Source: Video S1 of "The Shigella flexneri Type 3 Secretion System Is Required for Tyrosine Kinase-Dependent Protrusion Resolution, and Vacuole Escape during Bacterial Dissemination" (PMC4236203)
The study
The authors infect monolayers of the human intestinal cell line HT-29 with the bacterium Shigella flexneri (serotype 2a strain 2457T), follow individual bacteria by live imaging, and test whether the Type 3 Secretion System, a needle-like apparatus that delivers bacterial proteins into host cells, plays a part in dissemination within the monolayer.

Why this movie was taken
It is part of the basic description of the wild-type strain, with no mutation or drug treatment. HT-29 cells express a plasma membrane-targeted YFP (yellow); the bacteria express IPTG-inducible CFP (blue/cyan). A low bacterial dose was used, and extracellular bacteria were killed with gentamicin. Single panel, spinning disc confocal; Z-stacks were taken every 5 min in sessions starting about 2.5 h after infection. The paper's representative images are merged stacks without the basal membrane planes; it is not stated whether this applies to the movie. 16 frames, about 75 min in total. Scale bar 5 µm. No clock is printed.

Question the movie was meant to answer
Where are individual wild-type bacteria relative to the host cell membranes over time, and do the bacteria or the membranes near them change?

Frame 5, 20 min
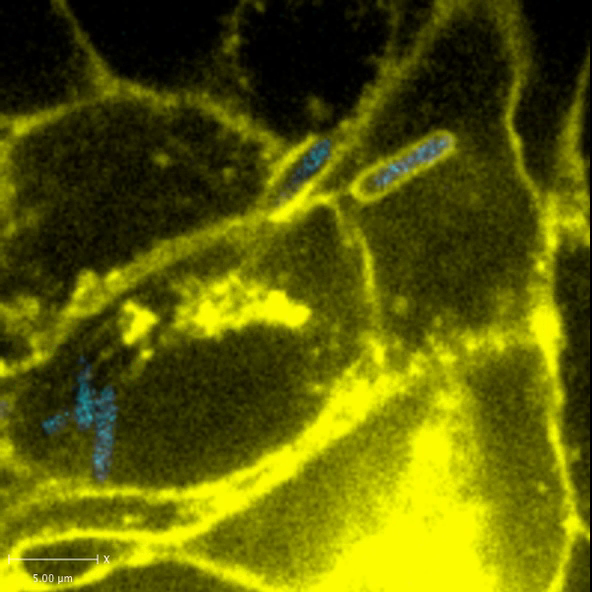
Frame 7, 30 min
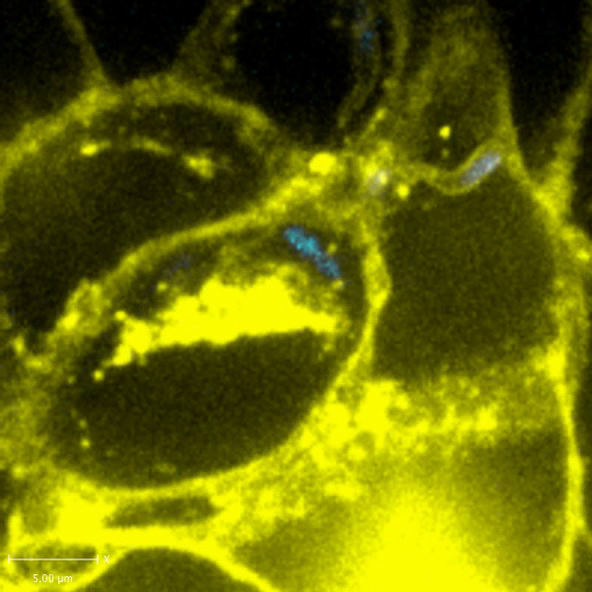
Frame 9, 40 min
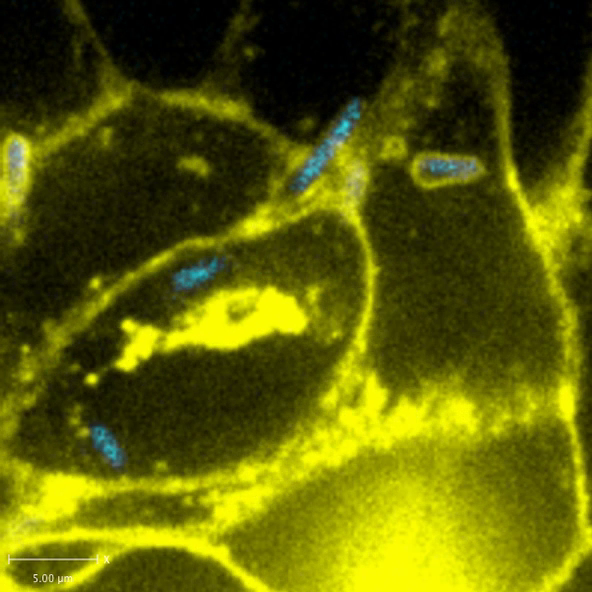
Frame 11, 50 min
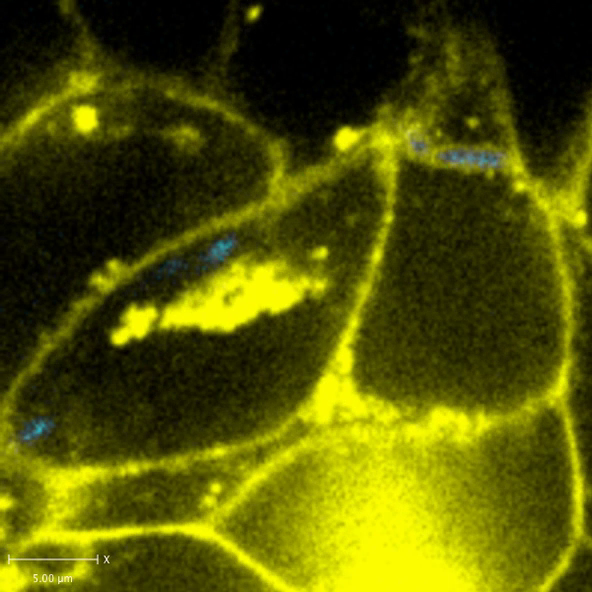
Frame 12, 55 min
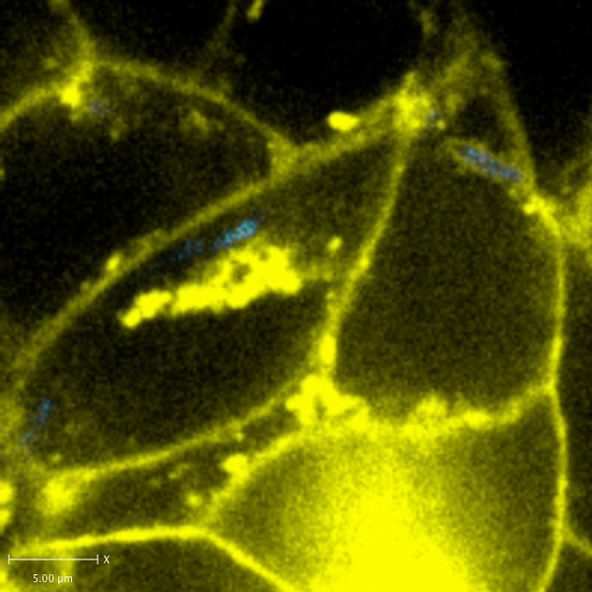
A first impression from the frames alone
Probable division inside one protrusion, with one sister leading on a tether and the other left at the junction. Seen: at 25 min CFP in the sheathed rod drops at mid-length. At 30-35 min one rod sits at the end of a thin sinuous YFP tether while a second CFP body stays at the junction, and by 50 min a small CFP body lies further in on the same path. Inference: Shigella divided while wrapped, so the two sisters had different fates, one distal and one near the neck. A sister in the neck could hold it open and delay scission, or supply secreted effectors to the same compartment. Established: protrusions are usually described as carrying one motile bacterium. Two overlapping bacteria at 25 min would look similar.

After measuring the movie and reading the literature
Wild-type Shigella divides inside a membrane protrusion
In one event, a normal Shigella bacterium very probably split in two while still wrapped in the membrane finger it had pushed into a neighbouring cell; one half went ahead on a thin tether and the other probably stayed near the cell junction.

Shigella spreads by pushing a finger of host membrane into the next cell. The finger normally pinches into a vacuole, from which the bacterium escapes. The first reader proposed that the leading wild-type bacterium divided inside this finger.

What cannot be tested comes first. There is no septum marker, and the frames are at least 5 min apart, so septation is inferred and the trailing body cannot be followed continuously.

The observation is there, in one event. The sheathed rod measures 4.7-4.8 µm in frames 5-6 while its CFP waist deepens to 0.30 of the flanking peaks. The leading rod is then 2.7 µm in frame 7 and 3.7 µm by frame 11. Four thresholds give the same halving (0.55-0.57), and no CFP is saturated. No YFP peak crosses the waist in frame 6, as expected if both halves share one compartment. Integrated CFP rises only 13% from frame 5 to 6, so a full-sized second rod did not join. I put division at about 0.87.

The count is small. Of 3 wild-type protrusions followed, 1 shows constriction and then separation. In Video S2 one rod constricts in its protrusion but returns to the primary cell before separating visibly, and another is ambiguous because the image edge cuts it. The mutant Video S4 is the clear positive case.

Against the fuller story, the junction body's CFP swings from 34k to 4k to 28k between frames 7 and 11, other bacteria pass nearby, and the junction itself moves. That it is the same sister is likely, not shown. Nothing measured indicates that it held the neck open or supplied effectors; the leading compartment looks closed by frame 9.

At frame 14 the recipient holds a bright naked rod and a dim body beside debris. Distance favours the bright rod being the trailing body, but motility could equally have moved the leading rod 4 µm. Fig 4A labels it as the single tracked bacterium; the identity is undecided.

The source paper reports division in protrusions for its mutant and says only that wild type never made large branching protrusions. Figs 4-7 were opened; Fig 4 shows the second body and a constricted wild-type rod without comment. PMC8903249 reports division with branching in ipgB1 mutants and none in wild type. One unbranched wild-type division fits both. With protrusions lasting 36 min on average, occasional division is expected. The result is a modest extension, and a caution for single-bacterium tracking.

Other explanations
(1) A second bacterium entered behind the first: about 0.08. For: another bacterium lies close by in frame 5, sampling is sparse. Against: total length changes by only 0.1 µm and CFP by 13% from frame 5 to 6, and the leading rod is then half-length. (2) Two rods already end to end in frame 5, or a bent single rod: about 0.04. A bent rod does not give two bodies in frame 7. (3) Focus or display artefact: about 0.01; stable over four thresholds, no saturation. (4) Division is real but the junction body in frames 9-13 is another bacterium: about 0.3, compatible with the main reading. (5) Frame 14: which sister is the bright free rod? Nearest-neighbour distance favours the trailing body (0.90 against 4.15 µm for the leading rod), but motility can cover 4 µm in 5 min and the bright rod lies roughly along the old vacuole axis. Undecided, about even.

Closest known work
Nearest: PMC8903249 (opened, passages on division): ipgB1 mutants tend to divide and resume motility in vacuole-like protrusions, about 25% branching, none of the wild type. Same: division in a protrusion stage in HT-29. Differs: mutant, and the score is branching. PMC4236203 (source, opened): division with branching in ΔmxiG/pmxiG; wild type said only to lack large branches. What is left as new: one non-branching wild-type division, with the sisters apparently separated along the protrusion. PMC12165337 (opened, passages): tethered vacuole-like protrusions and dynamin 2 at the neck; no division in those passages. PMC12421892 (opened, passages): Listeria protrusion timing and multi-bacterial vacuoles in phospholipase mutants; no sister split in those passages. PMC4786538 (opened, passages): review, places division in the cytosol. PMC8853559, PMC4783576 (opened, keyword search): nothing relevant.

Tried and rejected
YFP bleed-through as the faint trailing CFP: rejected by matched controls. Low dip alone as evidence of a septum: rejected, because touching pairs, merged objects and dim rods also give 0.3-0.5. Counting S2 as a completed wild-type division in a protrusion: rejected, separation is not seen there and CFP is partly saturated. Locating a missing frame by image correlation: not decisive, focus changes dominate. Elongation over frames 3-5 as a growth rate: not used, because tilt and timing are uncertain. Neck-side sister delaying scission: no measurement supports it.

